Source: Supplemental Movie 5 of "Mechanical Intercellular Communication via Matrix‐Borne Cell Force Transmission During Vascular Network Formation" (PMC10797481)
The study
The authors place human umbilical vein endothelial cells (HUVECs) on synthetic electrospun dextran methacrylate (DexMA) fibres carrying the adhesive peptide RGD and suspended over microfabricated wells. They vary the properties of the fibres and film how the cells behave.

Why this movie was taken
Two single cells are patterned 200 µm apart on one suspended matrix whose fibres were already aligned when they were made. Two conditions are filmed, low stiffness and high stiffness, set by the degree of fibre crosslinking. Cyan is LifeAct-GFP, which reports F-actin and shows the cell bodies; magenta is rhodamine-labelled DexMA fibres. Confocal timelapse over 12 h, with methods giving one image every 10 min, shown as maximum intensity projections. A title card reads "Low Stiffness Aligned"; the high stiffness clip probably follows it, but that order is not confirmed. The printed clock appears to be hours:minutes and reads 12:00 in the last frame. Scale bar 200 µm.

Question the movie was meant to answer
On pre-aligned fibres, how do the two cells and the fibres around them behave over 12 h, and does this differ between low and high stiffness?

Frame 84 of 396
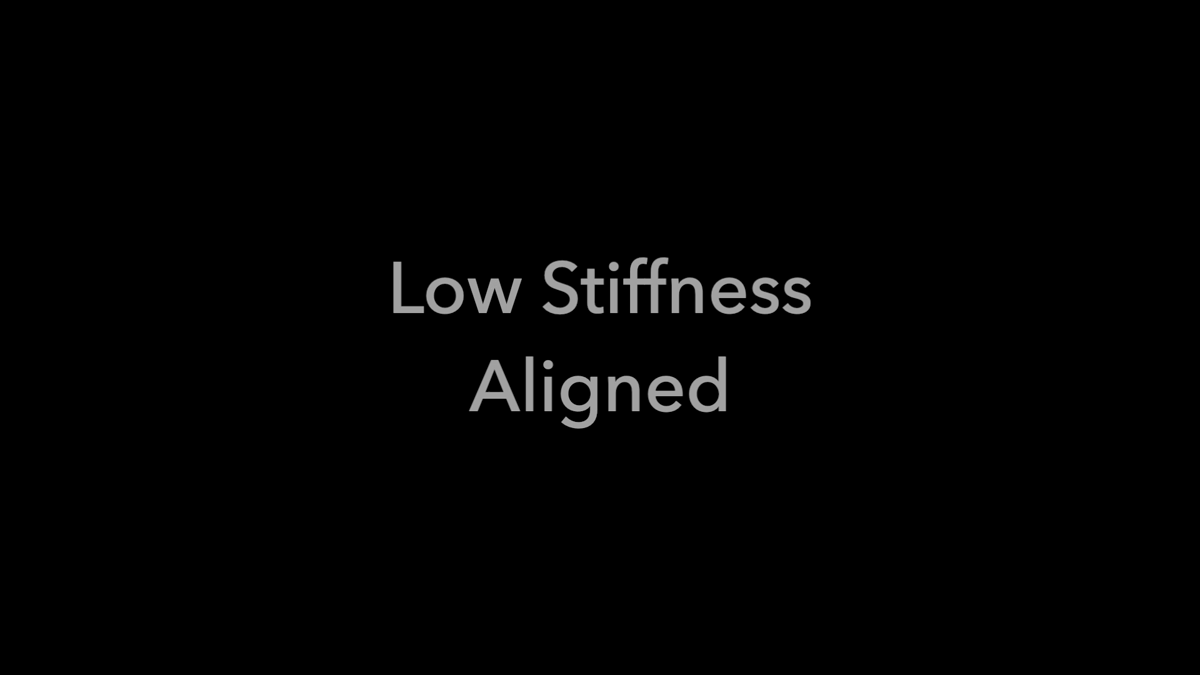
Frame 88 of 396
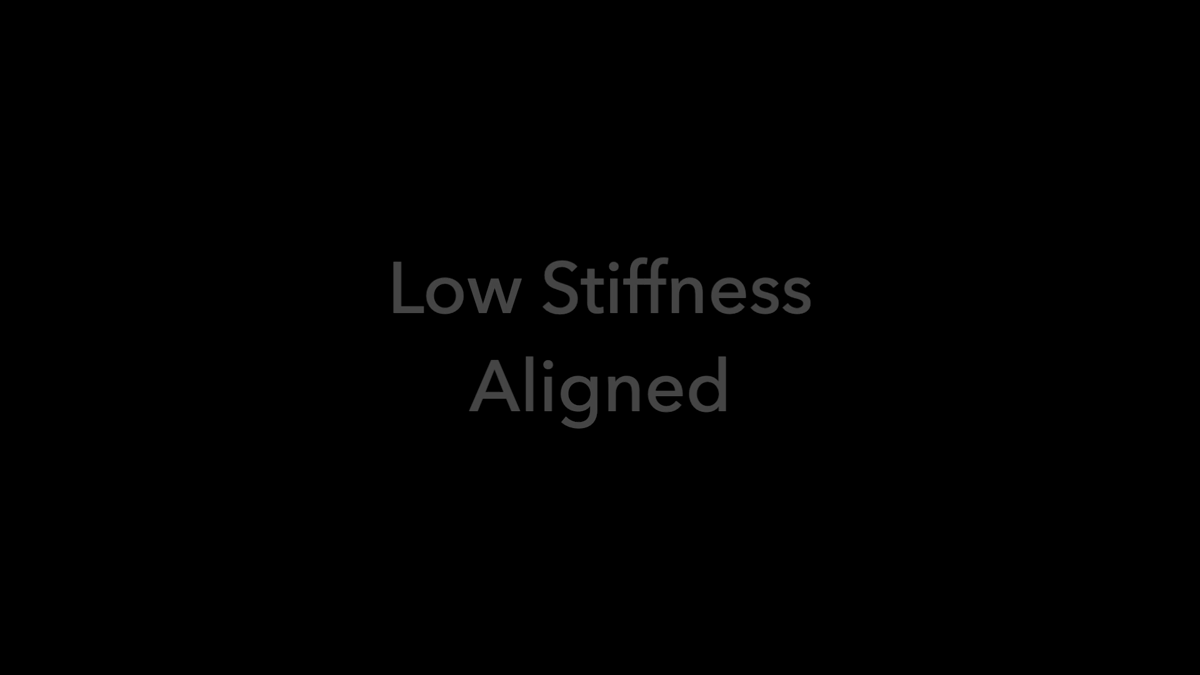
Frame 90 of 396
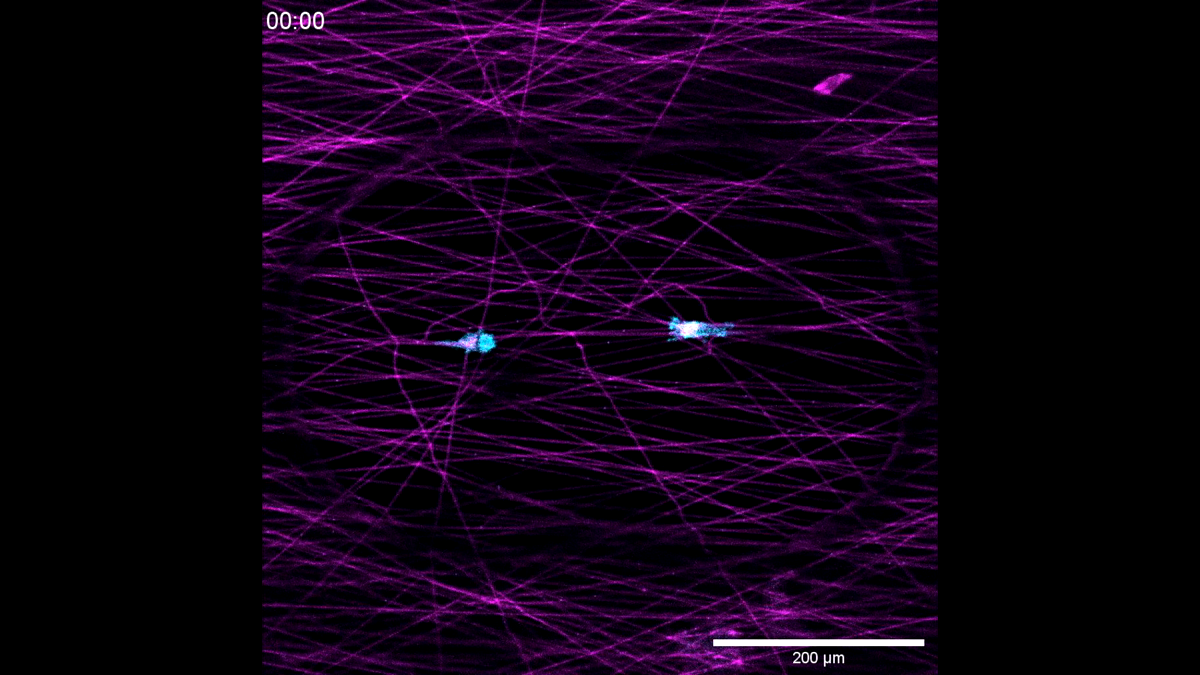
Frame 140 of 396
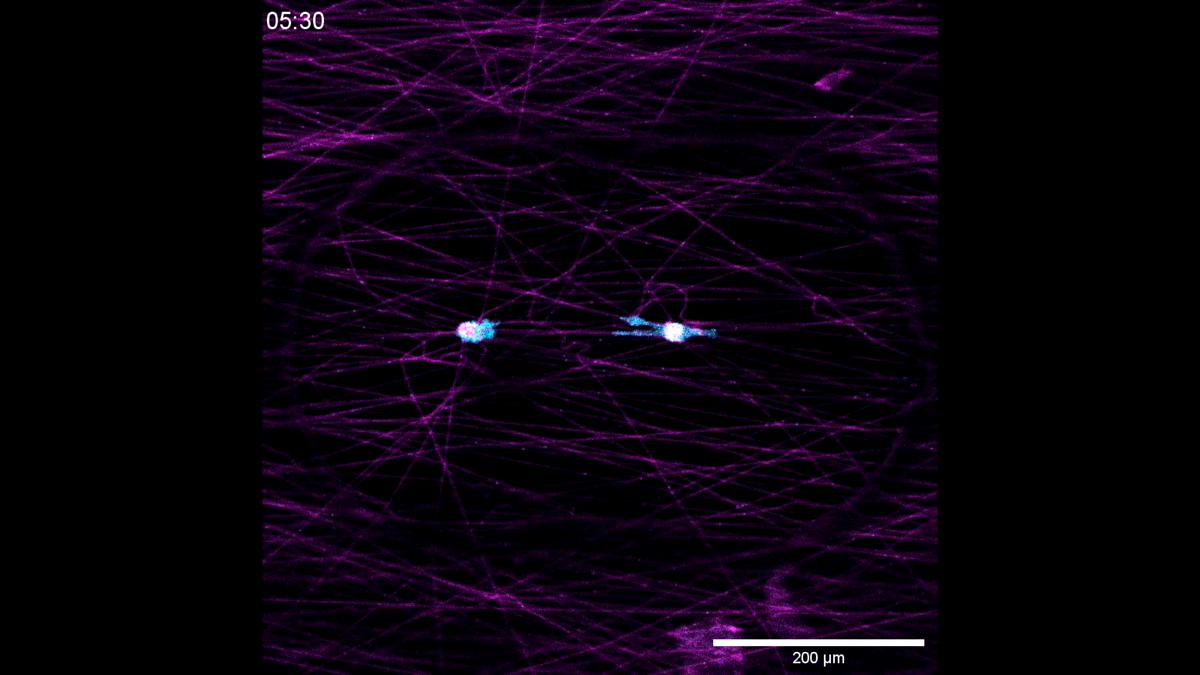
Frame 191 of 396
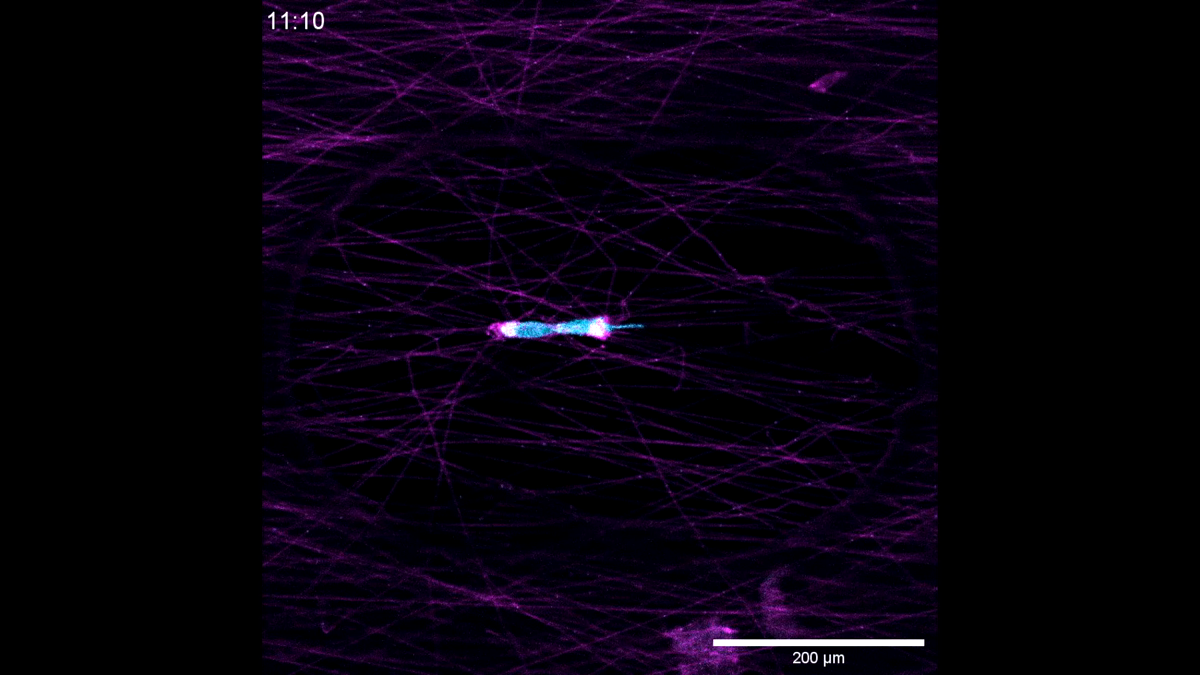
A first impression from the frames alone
Both cells and their fibres spring apart when one cell rounds up, before any contact. Seen: by 01:20 the right cell has one broad inward process. About 01:40 it rounds up, and the notes measured both bodies and the adjacent fibres moving outward in opposite directions within one 10 min interval. No F-actin bridge is visible then. Known: suspended fibres can store and transmit tension. Inference: the strand held a shared load that was released when an adhesion or fibre attachment failed, so one cell's loss of grip moved its neighbour. Whether the neighbour senses this is not shown.

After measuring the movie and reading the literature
One cell lets go and its neighbour recoils
In one filmed pair of blood-vessel cells on soft aligned fibres, one cell abruptly rounded up and, within the same 10-minute step, the fibres sprang away from it and the other cell, with no visible actin bridge to it, shifted about 9 micrometres outward.

This rests on one event in one pair. The tests that would prove its cause (cutting the strand, blocking contraction, a membrane dye, faster imaging, a second soft aligned pair) cannot be done with these movies.

What is seen: two endothelial cells sit about 200 µm apart on soft aligned fibres. Between frames 104 and 105, one 10-minute step, the right cell withdraws its inward process and rounds up. In that step the left cell shifts 9 px (about 9 µm) outward and the right cell's centroid moves 24 px the other way, part of that being loss of its process. Far fibres agree to a third of a pixel and the next two steps are nearly still, so drift is excluded. Fibre displacement changes sign near the tip of the withdrawn process, is 20 px or more close to it, and fades outward, keeping its sign past the left cell. Five of seven tracked nodes recoil by at least 4 px; two hardly move, and some patches above the axis on the right go the wrong way. No F-actin bridge is seen.

The best reading is release of tension centred on the right cell, carrying the left cell along. Had the left cell let go by itself, fibres on its inner side should have moved inward, and they did not. The load ran through a band of the sheet, since off-axis fibres moved too. No fibre is seen to break.

Several measurements are awkward. The left body was not drawn in during the preceding 90 minutes, though its outer fibre node was. It shortens more than its fibres predict, so it may have retracted partly by itself. The later inward shift at 138-140 peaks at the left cell, suggesting its own pull. At 144-146 the left cell falls back 6 px, but the right cell and most fibres move the same way, so that is not a second opposed recoil.

In the stiff pair, two sharp compactions gave at most 2 px of fibre motion, against 22, though everything else differed as well. A single soft cell rounded without recoil and its fibres relaxed later. The soft non-aligned pair gave no clean equivalent.

The paper argues that soft fibres carry force between cells. Its pair figures, Fig 3 and S8, do not plot this release, and related work covers the principle. It is an expected new case of a known kind. Whether the neighbour senses the unloading is untested.

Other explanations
1. Stage drift, membrane sag or focus (<2%). Against: far field coherent to 0.3 px, opposed motions, null next intervals.

2. Both cells relax at once, for example from a bath or light shock, or the left cell adds its own release (about 15%). For: left cell shortens 41 to 32 px, beyond the roughly 3.5 px expected from the fibre gradient (inference). Against: fibres on its inner side move outward, not inward as release of its own pull would give; its area and F-actin barely change.

3. LifeAct-negative membrane tether already joining the cells (about 5%). Against: off-axis and outer fibres move too. Needs a membrane dye; cannot be run.

4. Rupture of a fibre or junction (about 5%). For: one abrupt step. Against: main strand looks continuous before and after. A break under the right cell could be hidden.

5. Rounding by itself always gives recoil (rejected). The S2 single soft cell rounds at 110-113 while fibres move inward 0.9-1.0 px; its outward recoil (+2 px median) comes later, at 116-117. This also counts against a simple 'rounding releases tension' rule.

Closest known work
Nearest opened: PMC10797481 (source): same movie and principle of matrix-borne force. Left as new: a measured release event in which the non-touching partner is shifted outward.

PMC6327038 (passages read; same group): ECs on DexMA, spatially and temporally varying deformations and force propagation, fibres aligned between cells up to 300 µm. It stresses permanent deformation with limited recovery after lysis; here a partial fast recovery occurs in a patterned pair.

PMC10400639 (keyword passages only; abstract): infers cell-cell force transmission from correlated matrix fluctuations between pairs in fibrin. Nearest in logic; statistical, no single release shifting a partner in what I read.

PMC6478854 (abstract only): dynamic fibroblast contractions in collagen attract macrophages from hundreds of µm. Pulling and attraction, not release.

PMC6946139 (abstract only): matrix displacements with protrusion and retraction in endothelial sprouts; no remote partner.

The searches cover titles and abstracts of open papers, so absence is weak evidence.

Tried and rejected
Duplicate frames and drift removed. Shape change alone: rejected, 5 of 7 fibre nodes recoil. Green bridge: none above fibre-level signal. One strand carrying all the load: rejected, off-axis fibres move. Rounding always releases: rejected by S2 and the stiff clip. Recoils at 168-170, 182-183 and 191-192 set aside: cells already touch or are just separating. Large-window medians understate the event (L -4, R +3) because they pool off-axis fibres. S4: at 137-138 the left body moved out 5.8 px with fibre medians L -1, R +2, while the right body moved inward; at 150-152 both sides moved the same way; neither is a clean match. S4 matching dropped poor matches, so small events may be missed. S3 recoil (+3.2 to +3.5 px, frames 186-189) came while the cell was enlarging, not rounding.

